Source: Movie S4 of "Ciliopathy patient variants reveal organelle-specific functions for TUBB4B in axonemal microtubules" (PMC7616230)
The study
The authors sequence patients with PCD, an inherited disease of motile cilia, find heterozygous variants in TUBB4B, and use patient airway cells, cell lines and mice to test what these variants do to microtubules and cilia.

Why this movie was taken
It is part of the description of living patient airway cells, alongside side views from patients and both views from a healthy control. It shows a nasal epithelial cell culture from patient P8, who carries a TUBB4B variant and has PCD without sensory disease ("PCD-only"; the exact variant of P8 is not given in the text available), seen en face. It is a single greyscale transmitted-light panel with no fluorescent marker, label, clock or scale bar. The methods describe high-speed video microscopy of ciliated cells at more than 500 frames per second (20X phase contrast, 37 °C), but the rate and optics for this file are not stated separately. The caption gives 30 fps, probably playback speed. The file has 500 frames; real duration and scale are unknown.

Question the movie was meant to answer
What do the cilia on this patient's cultured airway cells look like from above, and how, if at all, do they move?

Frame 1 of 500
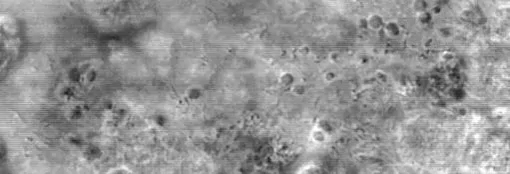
This is a nasal epithelium grown from patient P8, viewed down onto its apical surface. In healthy airway epithelium, multiciliated cells sit among secretory cells, and each carries a couple of hundred motile cilia. Dynein motors slide the nine outer microtubule doublets of each axoneme against one another, bending the cilium roughly ten times a second, and coordinated beating sweeps mucus along. The doublets are polymers of α/β-tubulin, and TUBB4B is a major β-tubulin of airway cilia; mice lacking it have airway multiciliated cells with only very few, short cilia (PMC10820790). A variant subunit could therefore limit how many cilia are built, how long they grow or how well they bend, even with one normal allele present. The movie asks which cilia P8's cells have and whether they move.

In this frame the surface is uneven and shows no obvious dense carpet of cilia. Rounded bodies lie singly and in clusters. Most are much smaller than the larger round cell outlines, so apical blebs, mucus droplets or swollen ciliary ends are more likely than whole shed cells. The cluster in the close-up is granular, and the epithelium beside it has a fine mottled texture that could be short or sparse cilia, microvilli or mucus. A few short threads elsewhere might be cilia. Contrast comes only from how cells and debris refract light, so cilia cannot be identified securely, and one frame says nothing yet about beating.

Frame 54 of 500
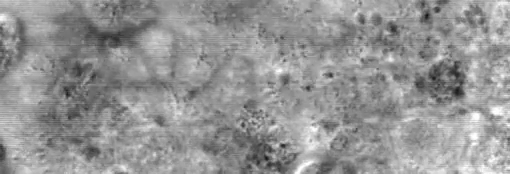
Some of P8's cells almost certainly have motile cilia, because parts of the surface swing in place with a steady rhythm from the first frames up to frame 52. Short threads beside a still rounded body near the middle of the culture sweep round and come back about every 6 frames, and the small body next to it rocks at the same pace. In the cluster at the left, the largest body swings by more than its own width about every 9 frames, a small body in the upper middle keeps a similar pace, and the lowest body of the left cluster takes about 14. Brownian jitter or steady flow would not return so regularly, and stage shake would not give each site its own rhythm; separately beating cilia would. The bodies return to their places, so this beating produces no visible net transport.

By frame 54 the rounded bodies blur and fine grains and threads sharpen across the field, most likely a focus shift rather than cells dissolving or cilia growing. The grains could be ciliary tips or microvilli, so the bare look of frame 1 partly reflected its focal plane.

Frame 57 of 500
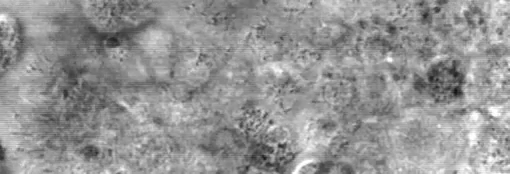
P8's epithelium shows no resolvable ciliary stroke over these three frames. What comes into view is mainly more of its apical surface as the focus keeps shifting. In the close-up, two compact dark bodies lose contrast, one almost in place, while a rounded, finely mottled patch sharpens beside them, roughly as wide as the larger rounded bodies. Cells cannot assemble such a surface within three frames, so it was probably there already, at a different depth.

Similar speckled patches appear elsewhere, separated by smoother areas. That patchiness would fit multiciliated cells scattered among secretory cells, with the specks being ciliary tips or short cilia seen end-on, but microvilli, secretory granules or mucus could look the same. A few short threads also sharpen near the patch, without a traceable bend and recovery. Because focus alone changes these textures, this interval neither strengthens nor excludes the local beating inferred earlier, and the larger bodies again stay put.

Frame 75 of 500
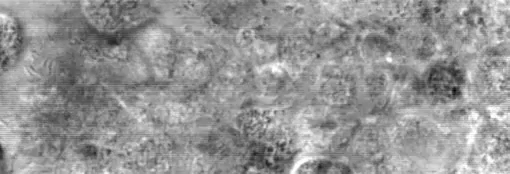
P8's cells keep beating at the same sites, now seen through a steadier focal plane. Through frame 72 the large bodies and cell outlines hold their place and sharpness, yet the dark patch beside the mottled mid-culture cell sweeps sideways, fades and re-forms about every 6 frames, the same rhythm the small body and threads had there before the focus moved. The cluster at the left, now blurred, still reverses about every 9 frames. A rhythm that belongs to the place and survives a change of focus fits cilia rooted in particular cells, and strengthens the earlier inference. Mucus tugged by those cilia could still make part of the moving contrast, and the unknown frame rate prevents a frequency in hertz.

By frame 75 the focus shifts again: the round body blurs and more rounded cell outlines appear. Near the body at the culture's left edge, several curved, roughly parallel threads become visible, the best candidates for cilia in this plane. They form a sparse local group, not a continuous carpet, and one view cannot show whether they beat. Nothing large is carried along the surface.

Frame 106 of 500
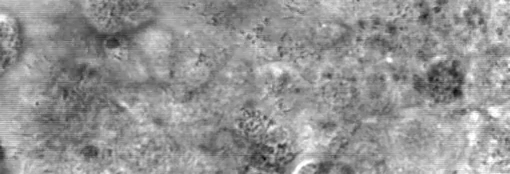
Small parts of P8's epithelium keep beating while most of the tissue is still, which supports scattered motile cilia rather than a working ciliary carpet. Through frame 100 the focal plane is nearly steady. The curved threads near the left-edge body stand splayed at 75-76, close together by 78-80, splay again by 85-88 and once more near 97. Bending cilia anchored at one place would do this, at very roughly 10 frames per cycle, although so few cycles give no reliable period. The dark grains just below the large body at the upper left rearrange more regularly, about every 9 frames, as the same cluster did before the focus moved. They are probably the rounded bodies and ciliary shafts of that cluster seen below their sharpest plane. Any force generated is too local or too poorly coordinated to carry material along.

By frame 106 the focus moves again: rounded outlines mid-field fade, and grains and a small dark body sharpen. The new dark patches in the close-up therefore cannot be counted as ciliary activity.

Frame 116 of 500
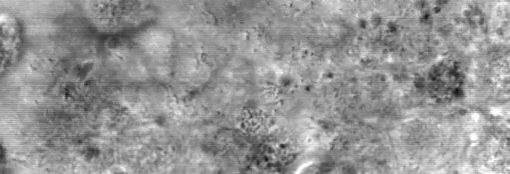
P8's epithelium shows a tuft of cilia at work, as the patch just below the large upper-left body cycles through the same shapes. A fan of thin dark and bright rods stands above a dark point at 106-107, folds through an arch and a dark strip by 109-112, and spreads again at 114-116, about nine frames after its first appearance. The round body nearby stays sharp through frame 114, so most of this reshaping is not explained by refocusing. Rods that diverge from one base and return to one shape fit cilia beating from anchored basal bodies. The dark, blurred bodies beyond the rods travel with them, so they may be attached to the rods or form their ends. Mucus strands pulled by hidden cilia are still possible but would not so easily make several straight rods.

Tiny specks nearby also appear, shift or vanish. They could be ciliary tips crossing focus, or particles stirred locally or moved by Brownian motion. By frame 116 focus shifts again, blurring the round body, while the large cells stay put: there is still no coordinated transport.

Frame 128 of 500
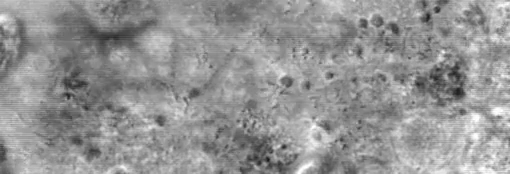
The small tuft in P8's epithelium keeps its nine-frame rhythm, which makes motile cilia rooted at a fixed base the best reading. Above the almost stationary dark point, the fan of rods becomes a dark column by frame 118, breaks into grains by 122, fans out again by 123-126 and closes into a dark bar by 128. Around 123-125 two dark rounded bodies sit at the far ends of the rods and swing with them as they bend. They could be swollen ciliary ends, or blebs and mucus droplets stuck to the tips; unlabelled frames cannot tell. Free debris would not keep such an anchor or return to the same shape on schedule. The unknown frame rate still prevents a frequency in hertz.

Lower in the close-up, specks sharpen at 118-120, vanish by 122, reappear at 124 and are gone by 126, perhaps ciliary tips crossing focus or particles stirred locally. The large cells stay put, so the activity still drives no visible tissue-wide transport. The rounded bodies sharpening mid-field are probably coming into focus, not forming.

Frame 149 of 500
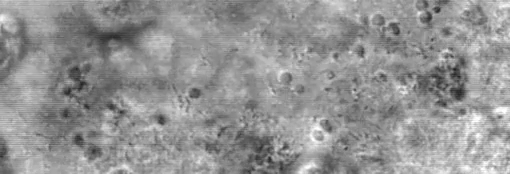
P8's tuft of cilia carries rounded bodies through a regular beat, now that the focal plane reaches them. The pair above the nearly fixed dark point lies away from it at frames 131-135, in by 136-139, away at 140-143, in again at 146-148 and away by 149. That is about nine frames per cycle, the pace at which the rods below fanned and folded. The largest body travels roughly along one line, by more than its own width, while the large cells barely shift. Brownian motion would not move both bodies together and return them like this. Their shared rhythm with the rods suggests that the bodies are swollen ciliary ends, or blebs or mucus droplets held at the tips, rather than loose material.

In mid-culture, the small body still rocks beside a larger, nearly still one about every 6 frames, so it is driven separately. Active axonemes thus survive in scattered places, each with its own beat, but they swing attached bodies back and forth without visible net transport.

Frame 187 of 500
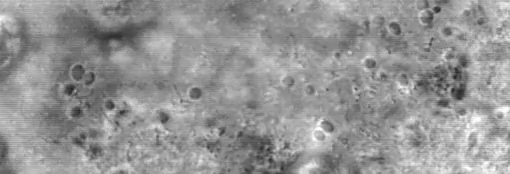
P8's cilia keep beating at several sites, each with its own rhythm. The largest body of the left cluster makes about four full swings over this interval: it is in against its darker neighbour near frames 155, 164, 173 and 181, and out in between. A second body just below swings sideways about every 11 or 12 frames, so it drifts in and out of step with the largest one, while the dark point between them barely moves. The largest body's smaller companions spread apart or tuck against it, so they are not one rigid clump. Neither stage shake nor a shared fluid surge could give neighbours different periods; separate cilia or small tufts could.

A small body in the upper middle, on the side of the dark granular cluster, alternates between two positions about every 9 frames, a rate close to that of the largest left-hand body. Short threads next to a still round body change angle and may be bare cilia. The bodies keep returning, with no coordinated transport. Their crisper outlines by 187 probably reflect focus.

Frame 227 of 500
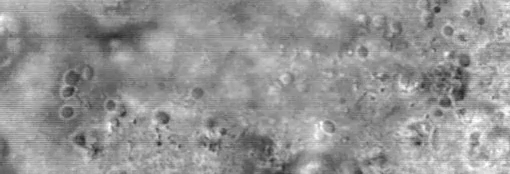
P8's cilia keep every site at its own pace. In the close-up the largest rounded body is pulled in near frames 190, 199, 208, 216 and 225, one beat every nine frames, and is out in between, as at 194 and 220. The body below it completes a sideways swing about every 11 frames, so the two are opposite at some moments and in step at others without any change in how they are driven. On the side of the granular cluster, the small upper-middle body shuttles along a differently angled line, also about every nine frames, while its neighbours stay still, which argues against stage shake. Two sites with nearly the same rate will look synchronised over a short stretch, so their similar timing is not by itself evidence of coupling.

A curved thread low in the close-up fades and reappears at one place, perhaps an anchored cilium bending through focus. The bodies return after each beat, so force is generated without visible transport. The paired body that fades mid-culture probably left focus.

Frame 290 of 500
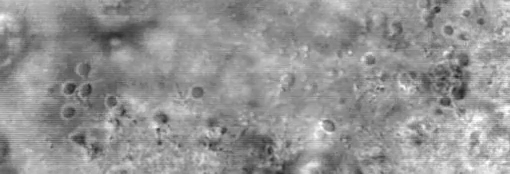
P8's cilia keep beating in the cluster of rounded bodies at the left of the culture, but neighbouring bodies do not hold a fixed order. The largest body is in against its darker neighbour at about 249-252, 257-260, 274-277 and 283-286, keeping its nine-frame beat. The smaller companion swings too: it comes in together with the largest body at 249-252 and 258-260, but by 277-281 and 289-291 it reaches the side of the third body when the largest one is out. Its relative timing has thus moved from together to nearly opposite within a few beats. That argues against the whole cluster being moved by one push, and fits separate cilia with slightly different or wandering rates. The lowest body keeps its slower swing of about 11 frames.

No body is displaced for good; the cluster ends where it began, so this is beating in place, not clearance. The small upper-middle body also keeps swinging about every nine frames, even where a focus change weakens its outline. The two largest-amplitude bodies fade at the outer end of their swing, probably because they rise or dip out of focus as the cilia bend.

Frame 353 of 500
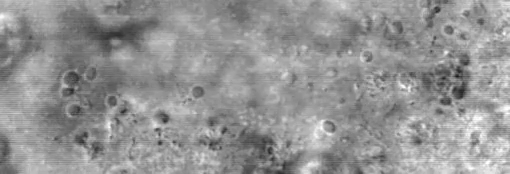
P8's cilia keep the left-hand cluster beating, and the companion leaves and returns on every beat rather than lodging anywhere. From about 308 to 338 it comes in towards the third body at nearly the same moments as the largest body moves in, but by 344-347 the largest body is in while the companion is out. Their relative timing wanders again, as separate cilia with similar but unlocked rates would do. The largest body itself stays regular, one swing about every nine frames.

The lowest body is less regular. It usually takes about 11 frames, but one cycle here, roughly 304 to 322, lasts about 18, with a long pause at one end before it swings again. A cilium or small tuft that sometimes hesitates would explain this; transient snagging in mucus is also possible. Fine threads between the bodies persist at one site while changing shape, and are probably ciliary shafts, though mucus strands cannot be excluded.

The small upper-middle body swings about every nine frames in steady focus. Force generation persists, without visible clearance.

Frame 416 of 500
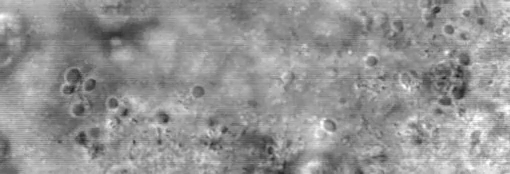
P8's cilia keep beating around mostly still tissue, with no drift or lasting displacement in the left-hand cluster. The largest body is in against its darker neighbour near frames 355, 364, 373, 382, 391, 400 and 409, out between each, while the companion is in when the largest body is out, as at 368-369 and 376-378. The two thus beat at the same rate in opposite phase throughout this stretch. The lowest body swings sideways about every 11 frames.

The small upper-middle body on the opposite side also beats about every nine frames. It is now at the end of its line nearer the speckled patch each time the largest left-hand body is in, whereas at the start of the movie it was at the other end at that moment. A rigid link or one shared fluid surge should hold the relation fixed, so this slow slip speaks for two independent sites that happen to have nearly equal rates. Weak coupling through mucus or fluid cannot be excluded. No body is carried away.

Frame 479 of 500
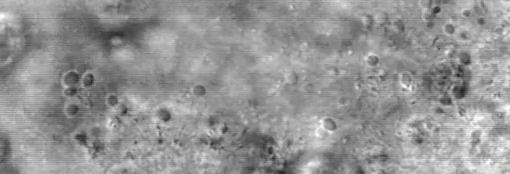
P8's cilia go on beating at a steady rate in both well-seen sites. The largest left-hand body comes in about every nine frames, near 418, 427, 436, 445, 454, 463 and 472, and the small upper-middle body keeps almost the same interval, averaging 8.9 frames and varying by about half a frame. Their turning points fall a few frames apart and that offset has changed over the movie, so similar rates explain the pairing without any link between the sites, although loose coupling through mucus or fluid is not excluded. Such regularity shows that the axonemes still working here have functional dynein-driven beating; what is disrupted is coordination between sites.

The lowest body again breaks its rhythm: after swinging about every 11 frames it lingers at one side from roughly 417 to 426, stretching one cycle to about 17 frames, then resumes. Under a dark rounded body farther along the culture, a thin thread anchored at a dark dot bends and straightens about every eight or nine frames, the closest view of a single cilium's stroke. The surrounding tissue stays still, so force continues without visible clearance.

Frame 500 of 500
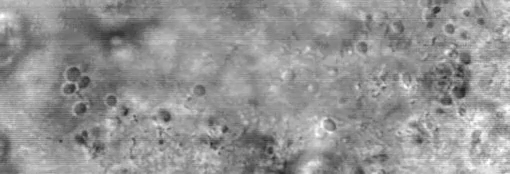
P8's cilia keep swinging the rounded bodies at the same pace right to the end. The largest left-hand body starts near its darker neighbour, is out at 483-486, back by 489-490, out at 493-494, back at 497-498 and leaving again by 500. That is the nine-frame beat this body has kept since the first frames. Unknown frame rate still prevents a frequency in hertz.

The small upper-middle body beats at almost the same rate, and the left body now trails it by a frame or two. Since their offset has drifted over the movie, nearly equal rates at separate tufts explain this better than a fixed link. The lowest left body follows its slower cycle, lying to one side at 489-493 and back by 497-500, so activity is not uniform.

This patient's epithelium thus retains motility at scattered sites, each beating in place with its own rhythm, without a visible ciliary carpet or clearance of the larger bodies. The swinging bodies are probably swollen ciliary ends or material held on the tips. One view cannot show how far low number, short length or abnormal structure of the cilia is responsible.

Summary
Airway multiciliated cells move mucus when dynein bends many tubulin-based axonemes in coordinated strokes. In P8's culture most of the epithelium stays still, but roughly a fifth of the view or less moves rhythmically, at about 30 scattered sites, from the first frame to the last. Each site has its own pace, from about 5 to 15 frames per cycle: about 6 for threads and a small body in mid-culture, about 9 for the largest left-hand body and a small upper-middle body, and 11-14 for the lowest left-hand body. A tuft of rods fans and folds over a fixed dark point every nine frames (106-128), and the rounded bodies at the far ends of the rods swing at that same pace (131 to the end). They are probably swollen ciliary ends, or blebs or mucus held on ciliary tips. Different rhythms side by side exclude stage shake or one shared fluid surge as the general cause. The bodies return after each beat, and none is seen carried across the surface. Focus shifts, as at 54, 75 and 106, explain much of the changing surface texture.

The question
The movie answers in part. From above, P8's cells carry no dense ciliary carpet, only separated threads and small tufts, whereas the healthy control filmed from the same direction (Movie S2) is covered by long cilia and moves almost everywhere, mostly with a rhythm of about 12-16 frames. P8's cilia do move: the beat at one site is regular (8.9 frames, varying by about half a frame), another sometimes pauses (304-322, 413-430), and neighbouring sites are not coordinated. The authors' caption calls this a paucity of short, bulbous cilia with disrupted beat; the sparse tufts, the rounded bodies at the ends of rods and the unmatched rhythms fit that, although length and bulbous structure cannot be measured here. The true frame rate is unknown. Nine frames at more than 500 frames per second would be above 55 beats a second, far too fast for an airway cilium, so that rate cannot apply directly to this file and no frequency in hertz, or comparison of speed with the control, is possible. One patient's view cannot attribute these features to the TUBB4B variant.

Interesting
1. Two distant sites beat at almost the same rate, yet their relative timing slips by nearly half a cycle over the movie: at the start (1-50) the upper-middle body is at one end of its line when the largest left-hand body is in, and by 355-416 it is at the other end. Equal rates suffice to explain this, so coordination between tufts seems weak or absent. Confidence is moderate. Stopping one tuft locally while tracking the other would test it.

2. Neighbours in one cluster change their order: companion and largest body come in together at 308-338 but in opposite phase at 277-291 and 360-378. With few cilia per cell, fluid forces between them may be too weak to hold a wave. Confidence is low to moderate, because the bodies overlap. Recording denser and sparser tufts, with cilia counted, would test whether spacing sets synchrony.

3. The rounded bodies swing with the rods below them (114-149). They could be cilia whose membrane is distended where axonemal microtubules are disorganised, as the authors' tomogram caption describes for another patient (Movie S1). Confidence is moderate that they ride on cilia and low for what they are. Membrane and acetylated-tubulin labelling, or correlative electron microscopy of a swinging body, would settle it.

